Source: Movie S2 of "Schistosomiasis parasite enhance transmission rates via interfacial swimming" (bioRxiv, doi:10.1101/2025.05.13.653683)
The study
The authors film the free-swimming larvae (cercariae) of the parasite Schistosoma mansoni, shed from infected Biomphalaria glabrata snails, in the laboratory and in field settings. They combine this with physical models to ask how the larvae move through water in search of a human host.

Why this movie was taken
It is the basic record of swimming when the larvae have room to move in all directions; earlier work described their movement in vertical and thin chambers. Live, unlabelled cercariae (body about 0.5 mm long) are in artificial pond water in a clear cuvette 1 cm wide, lit by LED ring lights; no fluorescent marker is used. After a title card, the frames show three views: two tall side views (left and centre) and a square view from above (right). That the two side views are simultaneous and along different axes is likely but not stated. Printed labels: scale bar 1 cm, speed x5. No clock is printed. The matching figure also has a projection coloured by time; whether it appears here is unsure.

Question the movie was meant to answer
What paths do cercariae follow when free to swim in three dimensions, and where in the cuvette do they move?

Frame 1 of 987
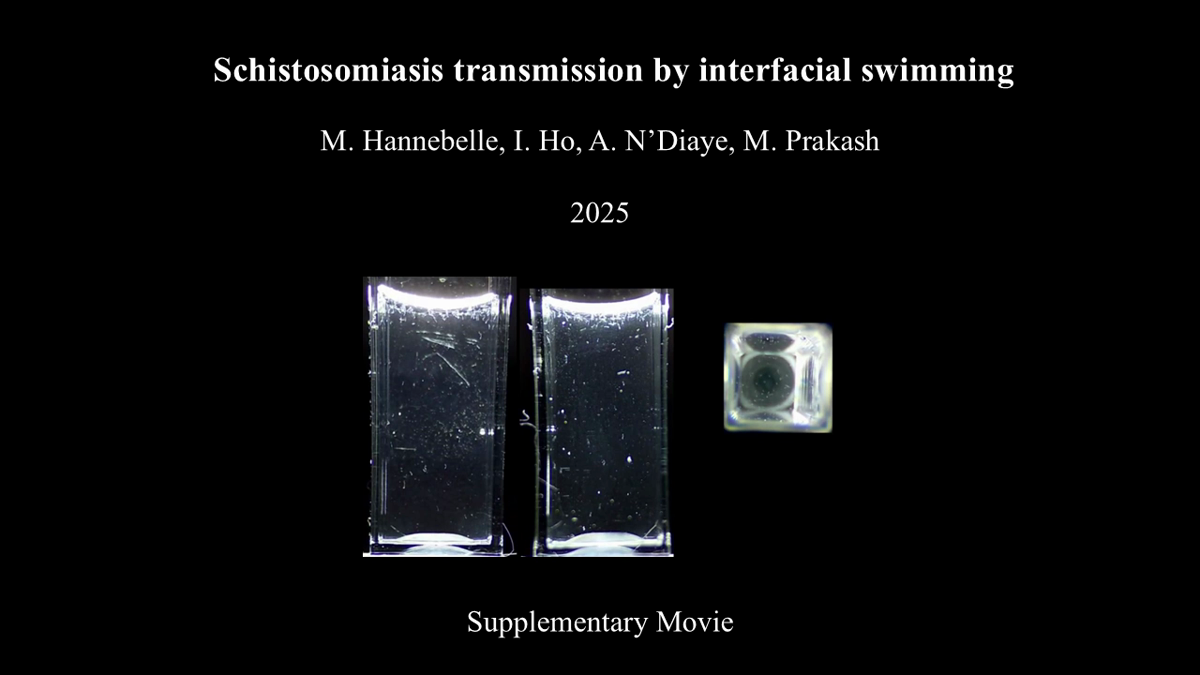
Each cercaria of *Schistosoma mansoni* is a dispersal stage built to find skin: a body carrying the penetration glands and suckers, driven by a muscular tail that ends in a fork. It does not feed, so it swims on glycogen stored before it left the snail; that tail store is not renewed and runs down during swimming [PMC2632657]. Cercariae are slightly denser than water. In earlier studies they alternated bursts of mostly tail-first upward swimming with passive sinking, the spread fork adding drag; such a cycle would hold larvae high in the water while saving fuel. Light and host chemicals are known to alter this behaviour [PMC2632657], and gravity and touch probably do too, but no host is described here.

The experiment asks what paths larvae take when free in all three dimensions, and whether they use the whole column or favour certain boundaries. At the start a dense band, probably of cercariae, already lies close beneath the curved air–water surface in both side views, and small bodies lie across the middle in the view from above. Bright specks also lie at many depths, but a still picture cannot tell larvae from debris and wall marks, nor swimming larvae from sinking or resting ones.

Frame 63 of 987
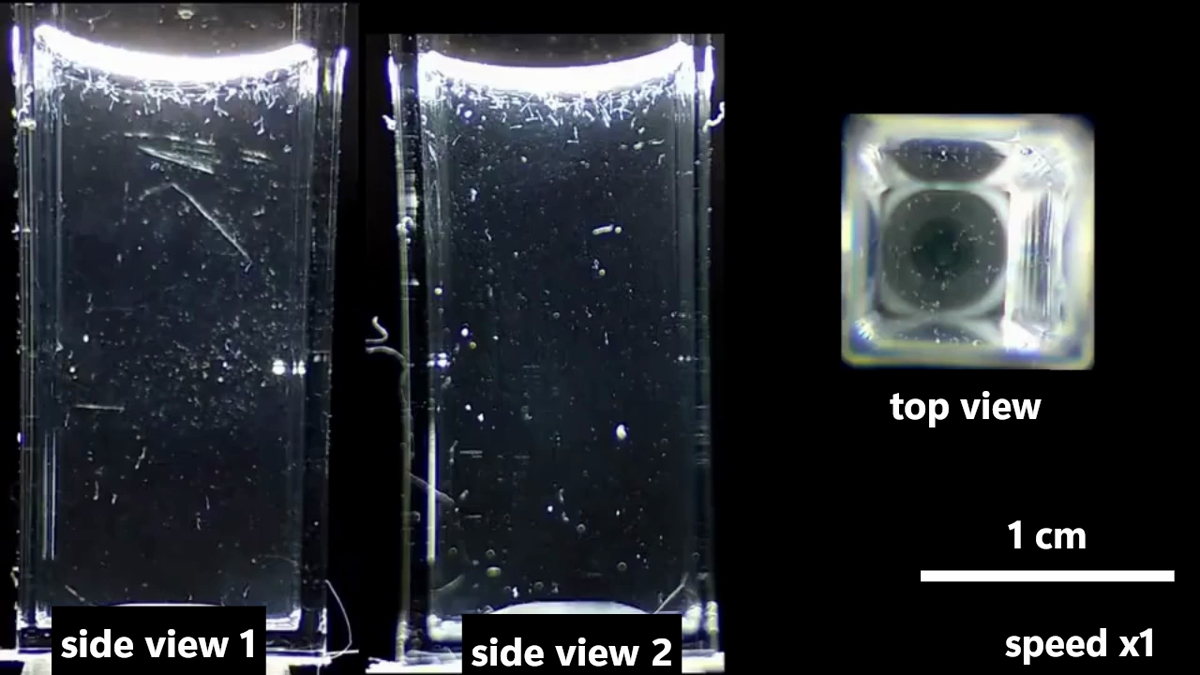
The cercariae are concentrated just beneath the air–water surface: now that the views are enlarged, short elongated larvae form a crowded fringe, within about 2 mm of the meniscus, in both side views. From above, similar short bodies spread across the central window rather than forming one clump, although that view combines all depths. Because larvae denser than water would sink if passive, holding this layer probably requires repeated upward swimming, with the surface stopping further ascent. Gravity sensing, attraction to light or capture at the interface could each contribute, and these frames cannot separate them.

Larvae are much sparser deeper down, and several of the brightest mid-water specks keep exactly the same places as in the opening still, so those are probably debris or wall marks. The fringe was already present at the start, so its formation is not seen. The printed speed here is x1, so this section runs in real time, but individual paths cannot be followed between a still and a single moving frame.

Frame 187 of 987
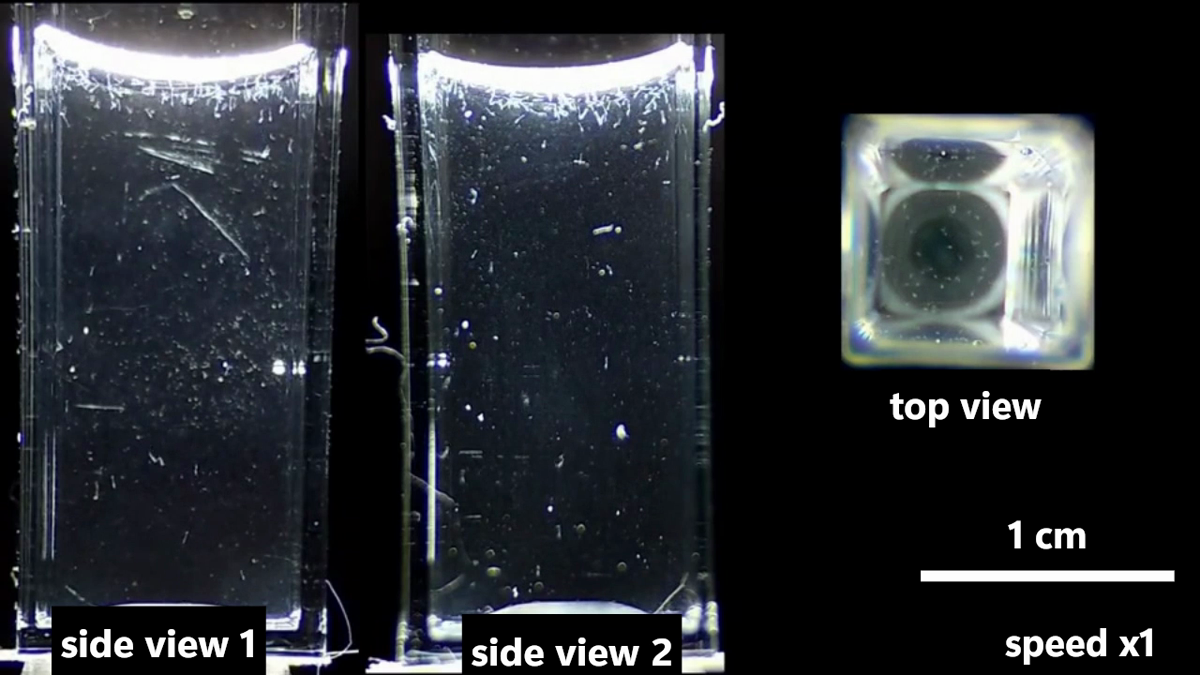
The cercariae stay crowded beneath the surface, but this layer is busy: in both side views the outline of the fringe changes repeatedly as short bodies shift and turn, while its depth stays about the same. That argues against all of them being rigidly trapped at the interface, though some could be held there. Individual larvae are also visibly swimming. In side view 2 one runs about 1.4 mm sideways while climbing about 1 mm back into the fringe, and another, 5 to 6 mm below the fringe, turns through most of a loop 1 to 2 mm across.

Nearby an L-shaped, later T-shaped outline sinks by about 0.7 mm. Each arm is about one larva long, so this is probably two larvae touching or overlapping. Slow sinking of slightly dense bodies fits, but the water is not still: fine suspended particles drift upward along one side of the cuvette and downward along the other by up to about 0.9 mm over this interval, a slow circulation whose cause is not shown. Slow vertical drift alone therefore cannot be read as behaviour; fast, turning or sideways paths can. Deeper water remains sparsely occupied, with no mass migration, and from above larvae change places without clumping.

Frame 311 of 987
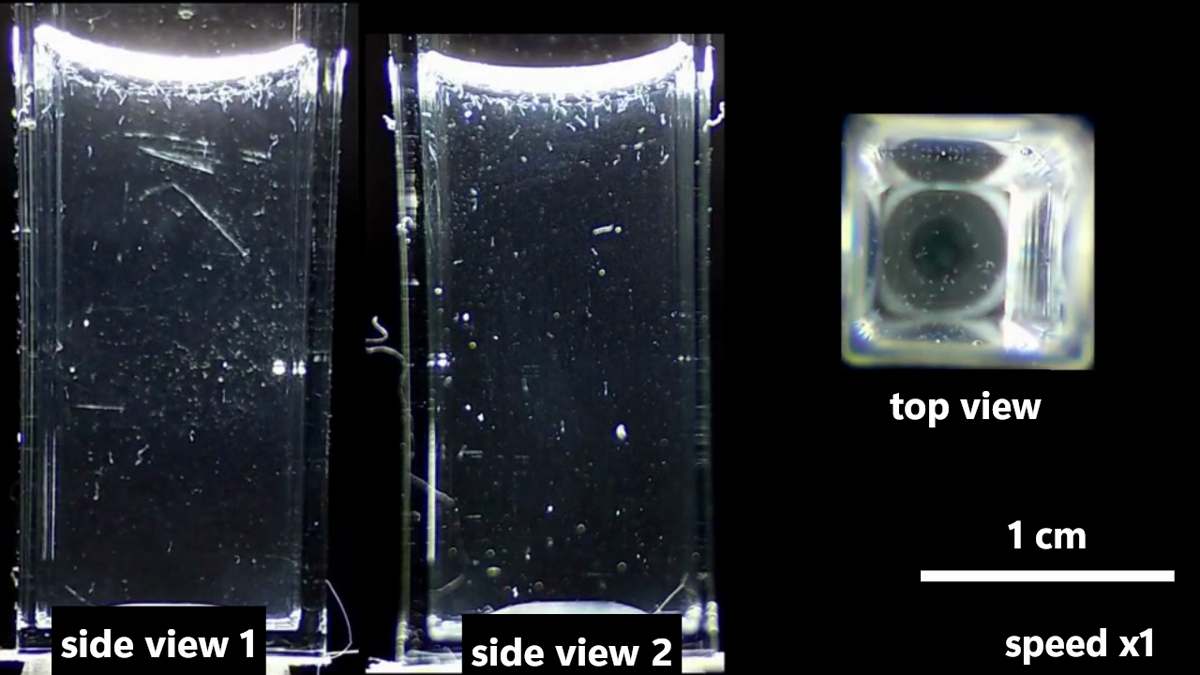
Some cercariae that had sunk below the surface layer now swim back toward it, which shows how the layer can keep its depth while its members come and go. In side view 2 one larva, where the touching pair had been, sinks a further 0.6 mm, then turns, travels more than 1 mm sideways and starts to rise. A second, closer to the wall, levels off, curves and climbs about 1 mm; a larva at matching depths makes the same rise in side view 1, so the two side views probably show it at the same moment. Sideways travel followed by ascent is hard to get from passive sinking, and these paths curve more tightly than the slow drift of fine particles, so tail thrust is likely.

The lower edge of the fringe loosens locally, with several short bodies standing apart, yet the layer stays about as deep as before. In mid-water two larvae circle at nearly constant depth, in loops roughly 1 to 2 mm across, so some swimming gives no net ascent. Late in the interval a small larva appears just above the floor and begins to rise. The view from above still shows scattered bodies without tight clusters.

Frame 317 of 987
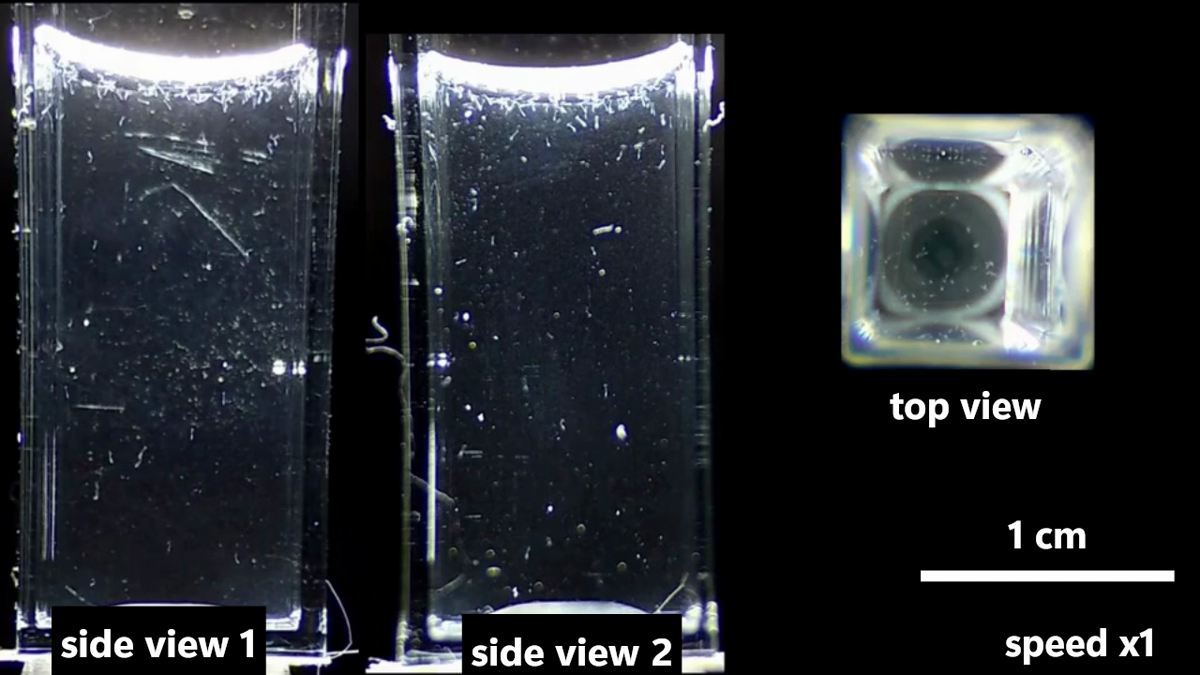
Larvae are bending actively while making little headway. Beside the wall scratches in the upper part of side view 1, a looped outline becomes more kinked and branching yet stays within a fraction of a body length of the same spot. It spans nearly 1 mm, about two larvae, so it may be two cercariae touching or overlapping rather than one. Passive drift would not readily change an outline this way so quickly, so muscle contraction is the likely cause. In other studies the tail beats many times per second, so these frames may sample different phases of a beat. Motion toward or away from this camera could hide some progress.

Not every body-like outline is a larva: an L-shaped mark in mid-water has kept its place and shape since the live section began and is probably fixed to the wall. The surface fringe keeps its depth and most of its arrangement over so short a time. Some of its changing outline may therefore come from larvae bending in place and not from exchanging places.

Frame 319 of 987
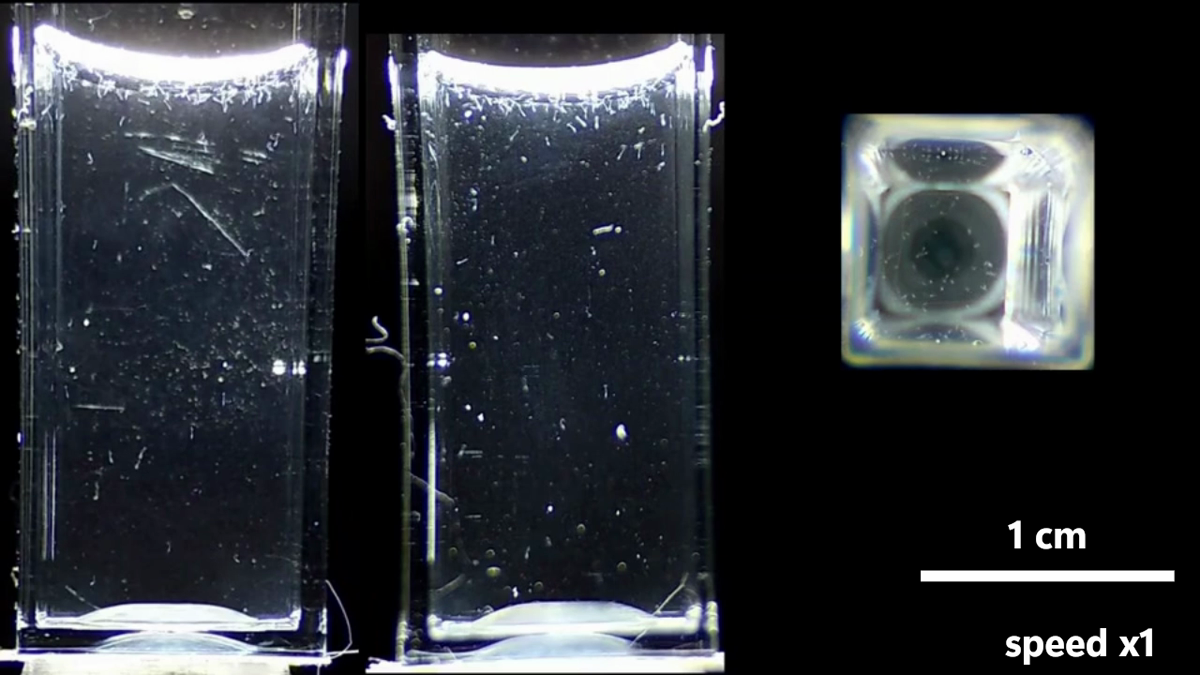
The cercariae do not visibly relocate over these two frames. The surface layer keeps its depth and arrangement, and even a swimming larva covers only a small part of its own length in so short a time, so this stillness cannot separate swimming, rest and slow sinking. One larva close to the floor of side view 1 shows why: its hooked body straightens here with almost no shift, yet it has risen a little under 1 mm since it appeared above the floor some 30 frames earlier. The change of shape is therefore probably a tail beat during upward swimming.

With the labels over the base now gone, the floor of the cuvette is exposed, and no obvious heap of settled larvae lies on it. If that holds, it fits a population that mostly stays suspended or returns upward instead of accumulating on the bottom. The bright reflection there could still hide some larvae, so this is only weak support.

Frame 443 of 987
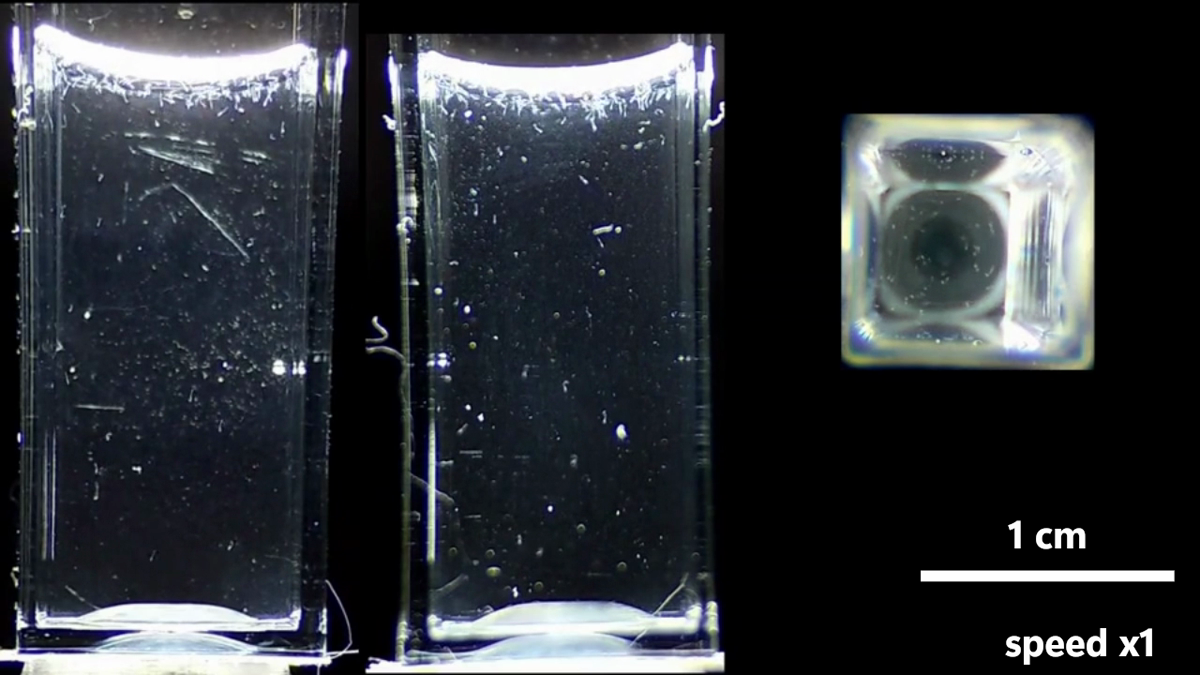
Cercariae travel down and up the water under their own power in two clear ways. In side view 2 one larva that dropped out of the fringe near a wall follows a smooth U: it descends about 1.2 mm more, levels off, travels about 3 mm sideways and climbs about 0.6 mm, its tilt turning with its course. In side view 1 a larva reaches the same depths at the same frames, so this is probably one animal seen along two axes, moving mainly in the plane of side view 2. A passive, slightly dense larva should not do this, so the tail is probably generating thrust while the body reorients.

Meanwhile the larva that rose from near the floor climbs steadily through open water by about 4.5 mm in both side views, almost straight up in side view 1. It moves at least five times faster than the fine particles drifting in the same water, so the slow circulation cannot explain it.

Deeper in side view 2, one larva sinks about 1 mm while another rises about 1.5 mm. The sinking one moves at about the speed of the descending water and may simply be carried. The rising one goes against the local drift, so it is probably beating weakly. The surface layer persists meanwhile.

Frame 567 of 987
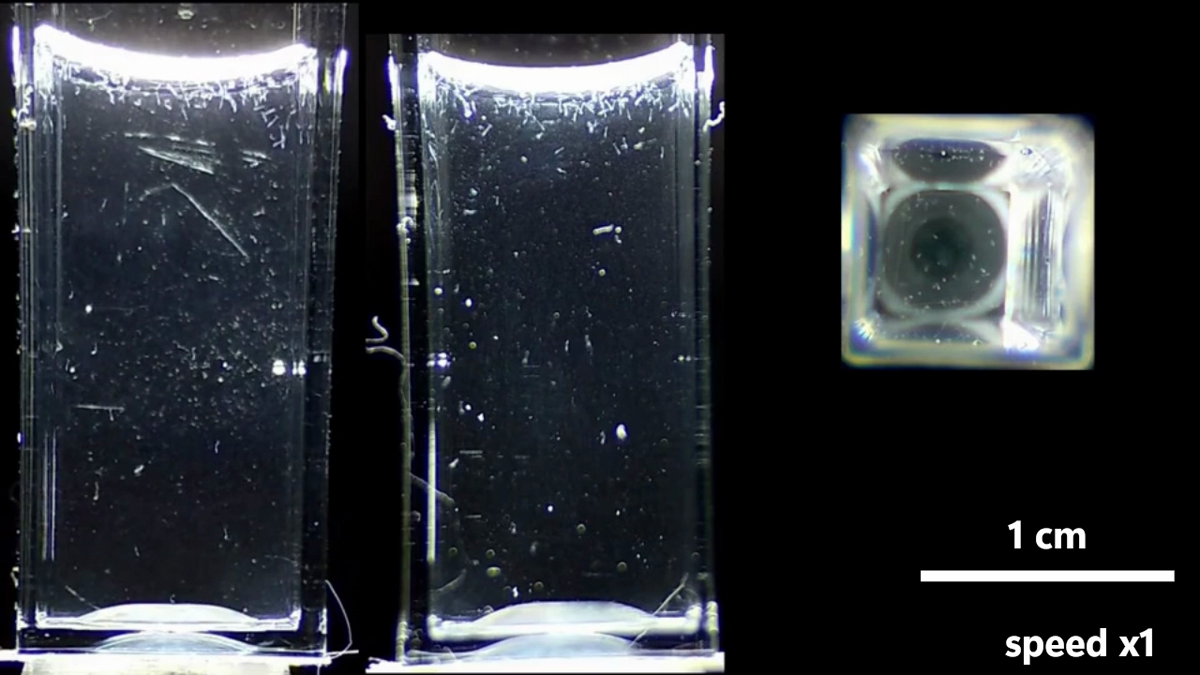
Several cercariae have left the crowded surface layer together and now hang below it, so the layer is locally deepening. This is clearest near one wall in side view 1, where short bodies loosen from the fringe midway through the interval and, by its end, stand up to roughly 1 mm below it, some touching one another. Several are club-shaped and nearly upright with the thick end down. The thick end is probably the body and the thin end the tail, the posture described elsewhere for a resting, sinking cercaria. Fine particles on this side of the cuvette also drift slowly downward, so paused swimming, contact among neighbours and the descending water could all contribute. A few larvae hung at similar depths there early in the movie, so this is a larger version of something already present.

Two excursions continue elsewhere. The U-shaped swimmer climbs back into the fringe, completing a trip down from the surface layer and back that reached about 2.5 mm below its starting point and spanned 4.5 mm sideways. The larva that rose from the floor gains another 4.6 mm at an unchanged pace. Individual larvae can therefore both leave and rejoin the layer.

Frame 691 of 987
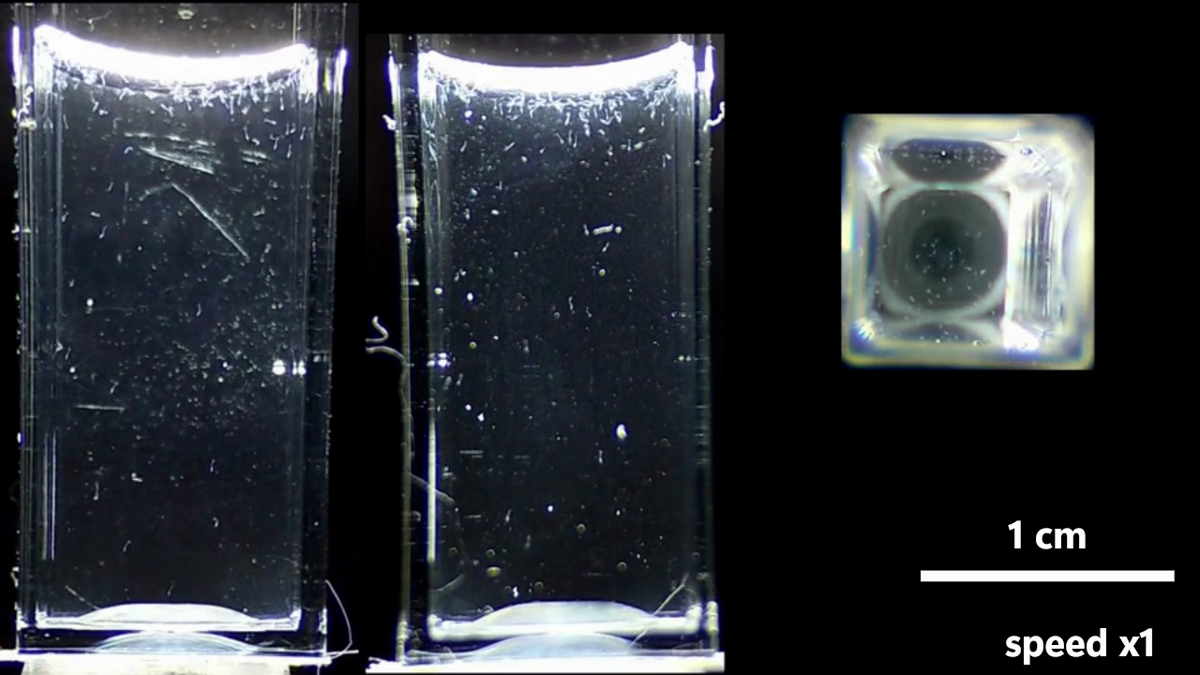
The cercariae that dropped out of the surface crowd near one wall in side view 1 have not kept sinking far as a group. They spread from a cluster a little over 1 mm wide to a loose one of about 2 mm, while its lower limit deepens by only about 0.4 mm. Many hang upright with the thick end, probably the body, downward. Slow particle drift on this side also runs downward, so sinking larvae should have gone deeper; some probably beat their tails enough to hold depth, or left and were replaced.

Individual swimmers cover much more ground. The larva climbing from the floor rises another 4.6 mm, almost straight up and still at the same pace. Another rises about 3 mm between mid-water and the fringe. A third leaves the fringe and plunges nearly 4 mm while turning sideways, at matching depths in the two side views. A fourth crosses about 3 mm sideways below the fringe, descending about 1.5 mm. These tracks outrun the fine particles several-fold and go in different directions, so they reflect individually powered swimming. A slower mid-water larva gains about 1.7 mm. The dense surface layer persists, probably resupplied by such climbs.

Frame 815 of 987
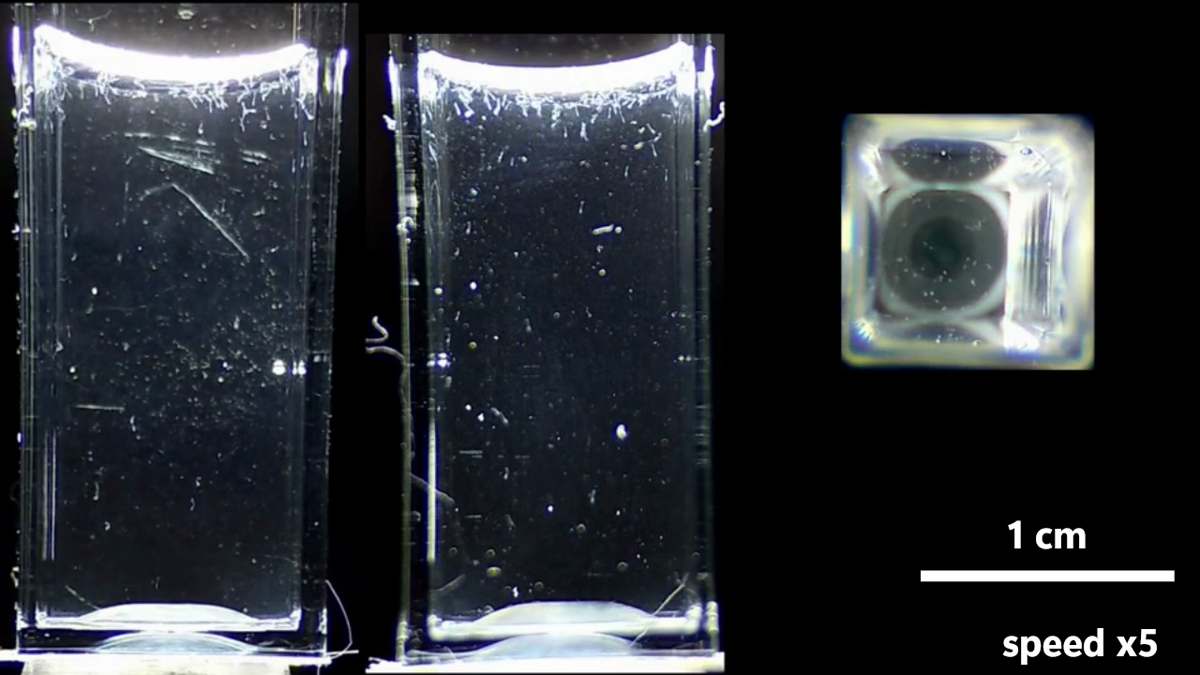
The cercariae that had dropped from the surface crowd near one wall in side view 1 have mostly left that water. The loose group thins while the movie still runs in real time, and the fringe above becomes compact again, though a few single larvae still hang there, some upright beside the wall itself. Sinking would have carried the group deeper, and no matching influx appears below, so most probably resumed upward swimming. Single larvae could not be followed throughout, so the return is inferred.

The plunging larva completes the lower part of its path: in both side views it bottoms out, turns sideways and starts to climb, a second U-shaped excursion. The larva from the floor comes within about 2 mm of the fringe, having risen some 17 mm in all.

Later in the interval the printed speed becomes x5, so more real time separates the frames. The layer still keeps its depth. Deeper in side view 2, near the wall, a large bent body moves about 2 mm sideways and rises about 2 mm, then slows. At times it is about two larvae long, so it may be two cercariae in contact, pulling against each other. The view from above shows rearrangement without clumping.

